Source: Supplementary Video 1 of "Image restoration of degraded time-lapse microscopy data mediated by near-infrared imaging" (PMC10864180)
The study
The authors train a neural network on fixed samples imaged twice, once in GFP and once with a near-infrared dye bound to that GFP by a nanobody. They then apply the network to GFP time-lapse images of living samples. The method is called IR2.

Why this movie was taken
It applies the network to live development. A living Drosophila embryo (the paper also says larva) carries His2AV-GFP, which marks all cell nuclei. It was embedded in agarose in a plastic tube and filmed by light-sheet microscopy at room temperature. Top row: GFP as recorded. Bottom row: the same data after the network (IR2); no near-infrared dye is imaged live. Columns: left, 3D reconstruction seen in xy; middle, the reconstruction rotated by 90 degrees (xz); right, one z plane near the embryo centre. Images are greyscale; brightness reports nuclear GFP or the network's estimate of it. Scale bar 100 µm. Frame interval, total duration and starting stage are not stated, and no clock is printed.

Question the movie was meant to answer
How do the recorded and network-processed images compare across the embryo and over time, and what can be followed in each?

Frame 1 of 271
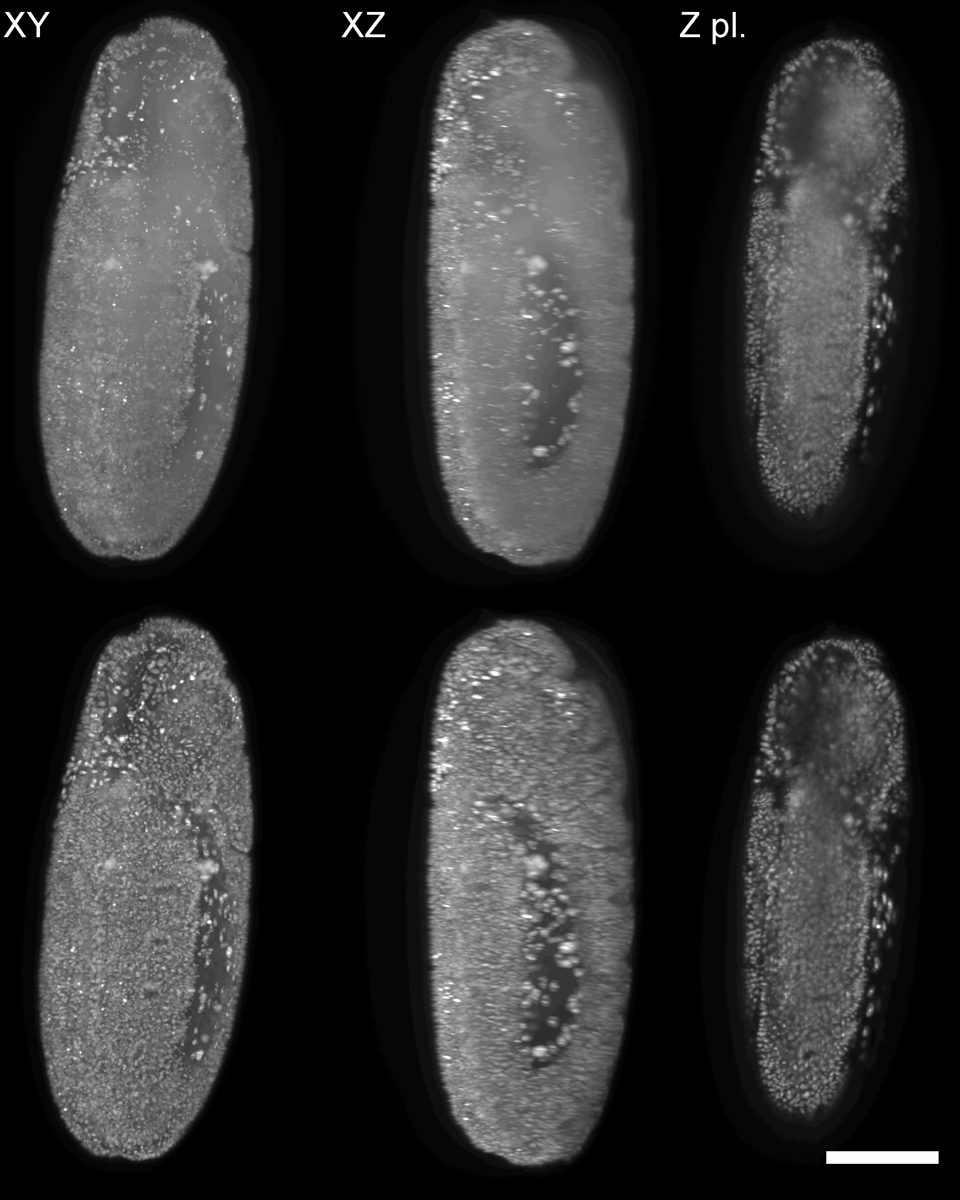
A Drosophila embryo is building its body from sheets of cells that fold, spread and slide. His2Av-GFP, a histone H2A variant built into chromatin, marks every nucleus, so it can report cell density, position and, where resolved, chromosome condensation at mitosis, but not cell borders. As the embryo shapes itself, its germ band normally extends and retracts, and later the epidermis closes over the amnioserosa, a thin sheet of large, flat cells. The experiment asks how many of these nuclei remain traceable when tissue and yolk scatter the light, and whether IR2 recovers more of them.

The embryo is already cellularized and past early gastrulation: small nuclei pack most of its surface, the upper end is divided by furrows, and an elongated patch along one flank carries sparse, larger nuclei. This patch is probably amnioserosa, though yolk nuclei could lie beneath it. I would guess the upper end is the head; one frame cannot settle whether the germ band is extended or retracting.

Recorded GFP blurs into haze over much of the flank and upper end, where IR2 shows separate nuclei and traces the sparse patch farther toward the upper end. The central planes differ less. Nuclei seen only in IR2 are network estimates, so their continuity over time will matter.

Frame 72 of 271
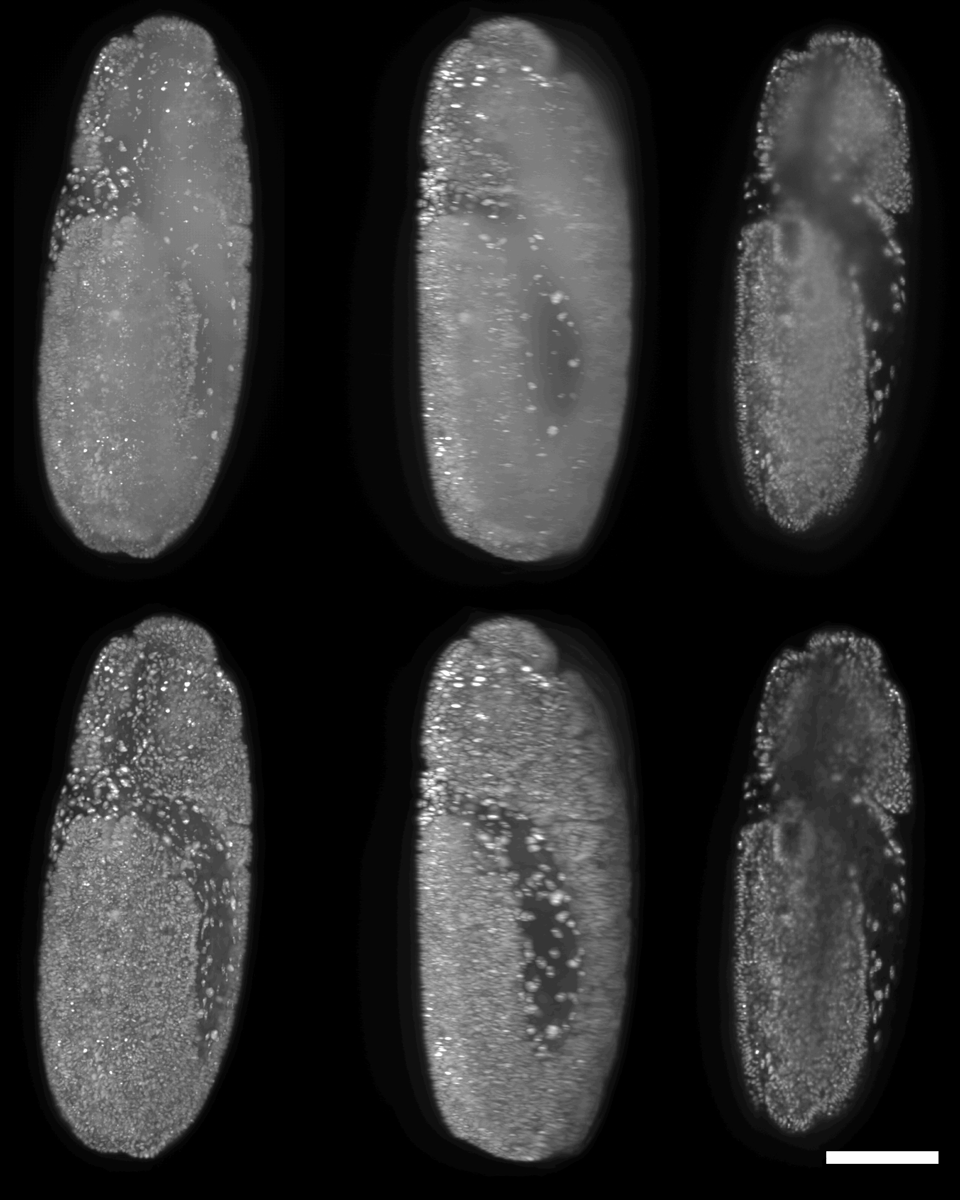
The germ band has probably begun to retract. Frames 1 to 71 hold one image, so this is only the second moment recorded; between the two, the blunt front of the tail tissue has moved about 40 µm away from the head. The lateral sparse strip stays roughly in place, which argues against simple rotation. The gap it leaves is bridged by large, scattered nuclei joining the strip along the flank, a wrapped arrangement that fits amnioserosa around the tip of a folded germ band and supports my guess that the head is up. In the central plane such nuclei form a single outer layer over dark, probably yolk-filled space, so most are unlikely to be yolk nuclei.

In other studies, amnioserosa cells over the tail tip and along the flanks help drive retraction (PMC9574642); nuclei alone cannot show those forces. A ring inside the tail tip, possibly hindgut, appears in both central planes.

IR2 shows the strip as continuous, where recorded GFP loses much of its flank portion. The fully recorded stretch near the head supports that continuity.

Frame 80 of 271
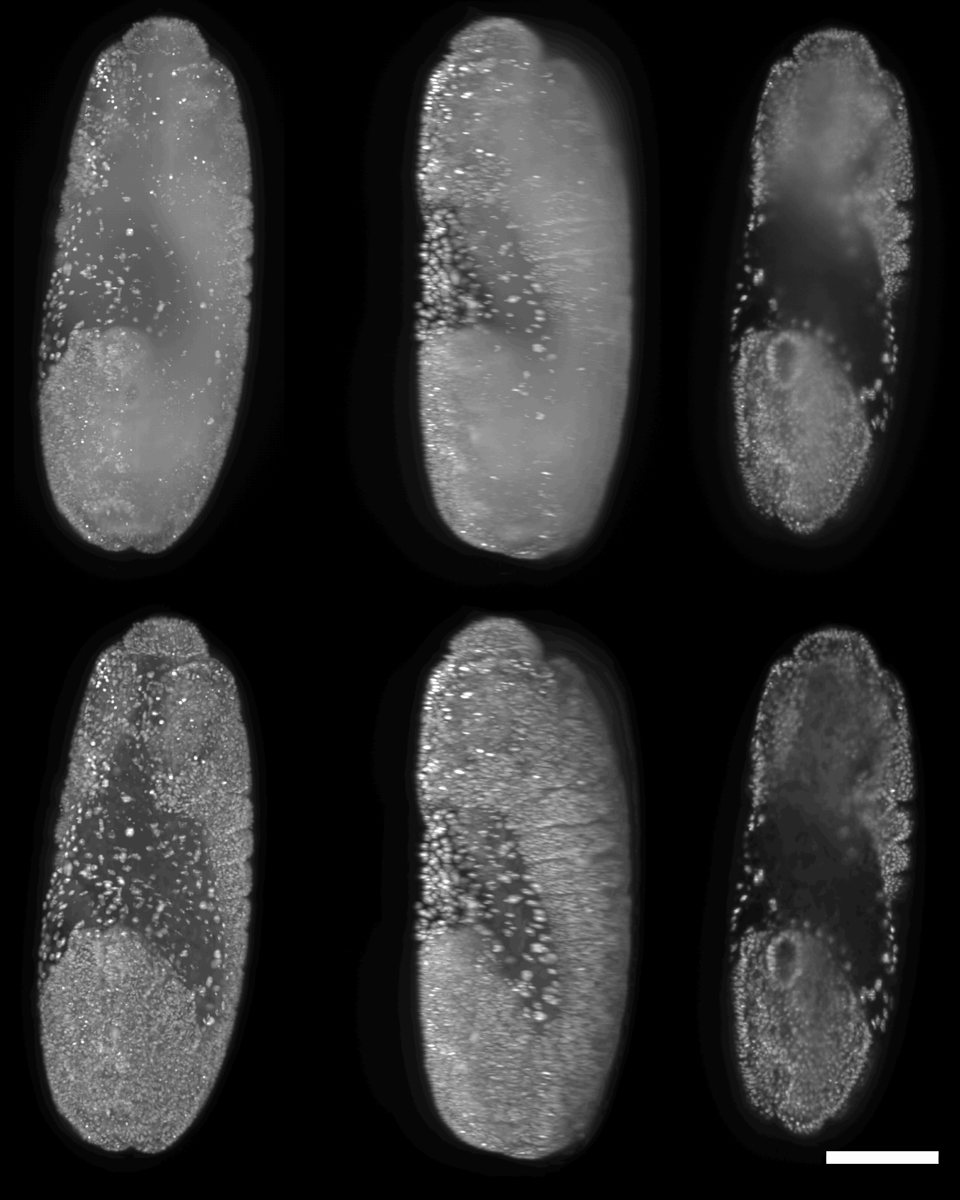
The germ band is now clearly retracting. Its tail tip slid about 100 µm away from the head since the previous image, against about 40 µm in the step before. Each image is held for several frames and the real time between images is not given, so this is a larger step, not a measured acceleration. The ring inside the tip moved with it, as expected if hindgut. The rear pole stayed put while trunk tissue acquired regular transverse grooves, probably segmental furrows, which also argues against simple rotation.

Amnioserosa nuclei now spread across a broad area ahead of the tip, and the narrow flank strip has shortened and merged into it. This fits the amnioserosa unfolding from its wrap around the germ band to cover the exposed yolk, which appears as a larger dark space in the central plane. Its cells probably change shape and pull while germ-band cells shorten the tissue along its length; nuclei cannot separate these contributions.

Recorded GFP confirms many scattered nuclei, but IR2 alone shows the sheet's far margin clearly.

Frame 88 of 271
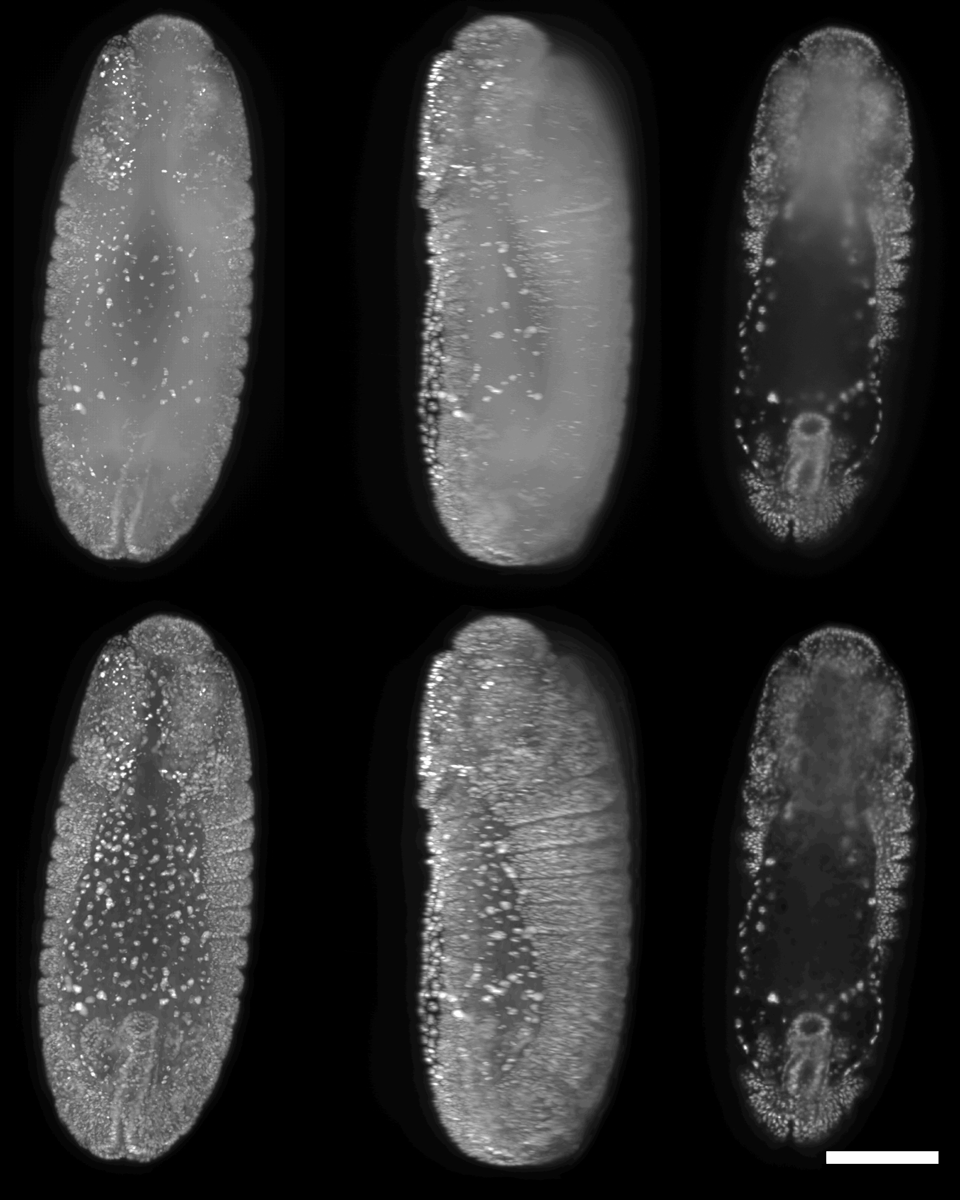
The germ band has almost finished retracting. The dense tail tissue has drawn back another 100 µm or so by the next recorded image, now sitting as a cap at the rear pole, and transverse segmental furrows run down both flanks. Amnioserosa fills the space between them along the presumed dorsal side. That new symmetry probably reflects unwrapping of the folded trunk, though some roll of the embryo about its long axis is now likely too.

The ring has proved to be the end of a thick-walled tube running toward a midline cleft at the rear pole, strengthening the hindgut reading. It moved only about 60 µm, so the outer tissue probably slid past it, unless the roll has changed where the plane cuts the tube.

The central plane also reveals an inner row of large nuclei along the rear yolk boundary, separate from the outer layer. Yolk or midgut nuclei may therefore contribute to the sparse population, which I earlier assigned mostly to amnioserosa.

Both versions show hindgut; IR2 better resolves the amnioserosa's borders with the epidermis.

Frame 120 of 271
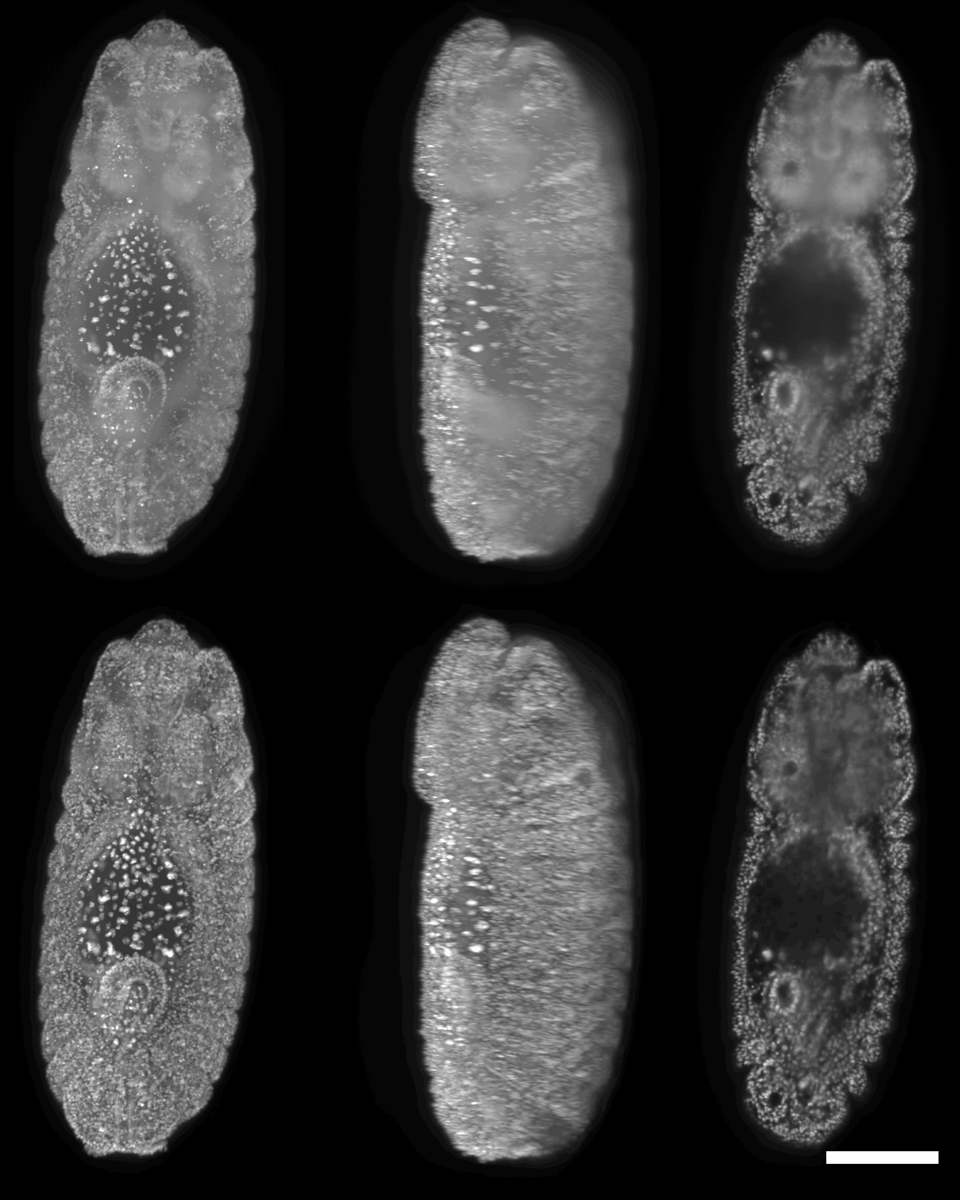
The embryo has moved from germ-band retraction into what is most likely dorsal closure, with epidermis advancing over the amnioserosa from both flanks. Sparse large nuclei that lined one flank in the central plane have given way to dense small ones, and the broad exposed field has shortened to roughly half, tapering toward the head. Its area falls by about 40%, from 20,000 to 12,000 µm², while the nuclei counted inside it fall only from about 130 to 117, so the sheet shrinks mainly by crowding its nuclei rather than by losing them. In other studies, amnioserosa cells constrict while an actin cable and zippering draw the epidermis in (PMC9574642); these need cell-border or actin labels. Large nuclei also overlie the coiled hindgut, so the dark area may underestimate the amnioserosa.

A denser inner layer spreads rearward along the yolk and now borders it, probably midgut enclosing it, supporting a midgut source for some of the earlier inner nuclei. The front lobe stands out behind a notch that is deepest near 112, then begins to draw back, suggesting early head involution. Paired lobes with nuclei-poor centres are probably brain around neuropil.

Recorded GFP independently shows the shrinking field; IR2 chiefly adds surrounding epidermal nuclei.

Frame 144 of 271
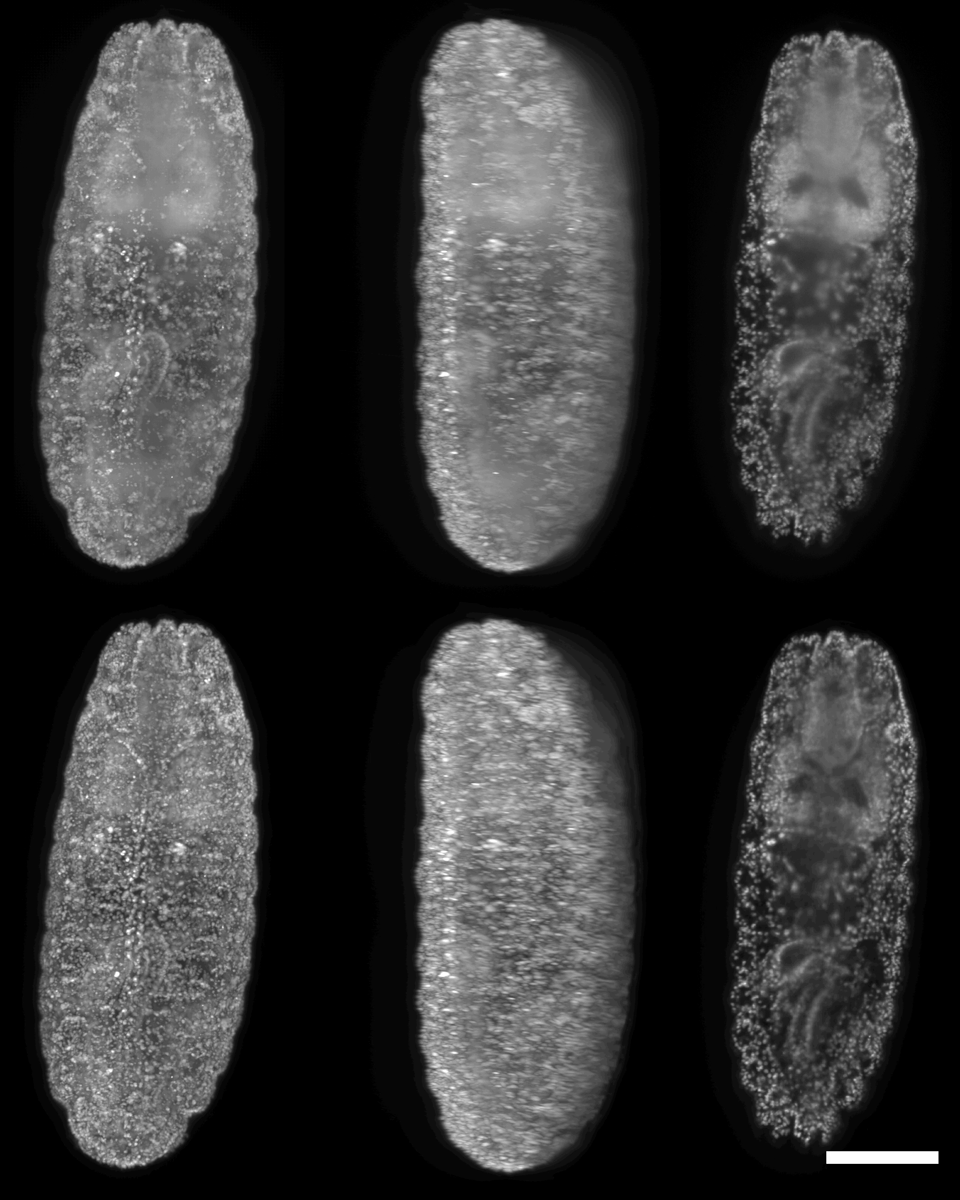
The epidermis has closed over the back, so dorsal closure is essentially complete by nuclear position. The amnioserosa field narrowed first, lost its clear border by frame 136, and is now replaced by dense nuclei with a bright file along the dorsal midline. That file grows directly out of the crowded field, through two or three bright columns at 136, so it is probably amnioserosa being drawn inside. In other studies, the epidermal flanks meet above the internalized remnants of this tissue (PMC9574642). Cardioblasts lining up as the dorsal vessel remain possible, because a nuclear label cannot separate them.

The front lobe no longer projects and the dorsal notch has gone, which supports head involution. The nuclei-poor brain centres have enlarged, probably as axons and synapses fill the neuropil.

The yolk space has shrunk and since 128 contains diffuse large nuclei, either yolk nuclei or midgut wall crossing the plane. From 128 a nuclei-lined wall also separates it from a second dark space beside the hindgut, perhaps a rear midgut compartment or simply body cavity. The hindgut, previously cut as a ring, now appears as a hooked tube, so it has shifted relative to this plane.

Recorded GFP confirms the midline file; IR2 follows it farther and resolves transverse segmental rows of nuclei.

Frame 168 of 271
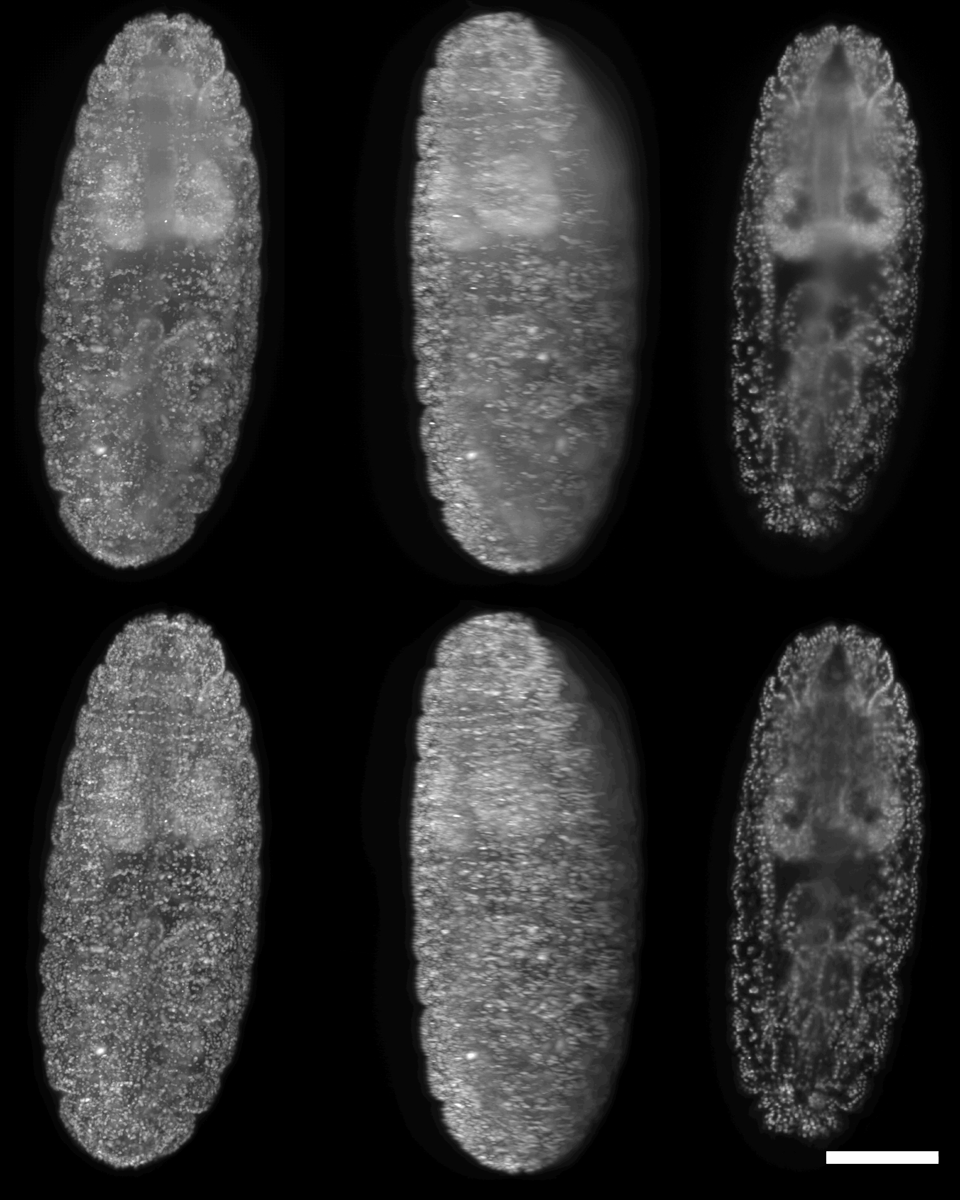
The midgut is probably changing from a yolk-filled sac into a chambered, looping tube. The front yolk space first became uneven, then by 160 split into rounded, walled pockets, and nuclei-lined profiles now crowd the rear half where the hooked hindgut lay. One of these rear tubes holds large nuclei in its lumen, possibly yolk nuclei enclosed with the yolk. In other studies, visceral mesoderm constricts the midgut at three sites to make four chambers, beginning at about the end of dorsal closure (PMC11977022); this label cannot show the muscle or its force, and the plane could also be cutting different loops.

The bright dorsal file shrank by 152 to a short cluster beside the hindgut bend and is no longer distinct by 160. Cardioblasts normally persist, whereas internalized amnioserosa degenerates (PMC12402285), so this loss favours amnioserosa nuclei dying, although sinking or a slight roll could also hide them.

Head involution has advanced: a midline cleft in front became a wedge-shaped cavity, probably the mouth and pharynx, with paired longitudinal walls running back between the brain lobes. Those lobes have compacted into clearer rims of nuclei around neuropil.

Recorded GFP shows the brain lobes mainly as glow, while IR2 reduces that haze and resolves more overlying nuclei. Both show the gut profiles.

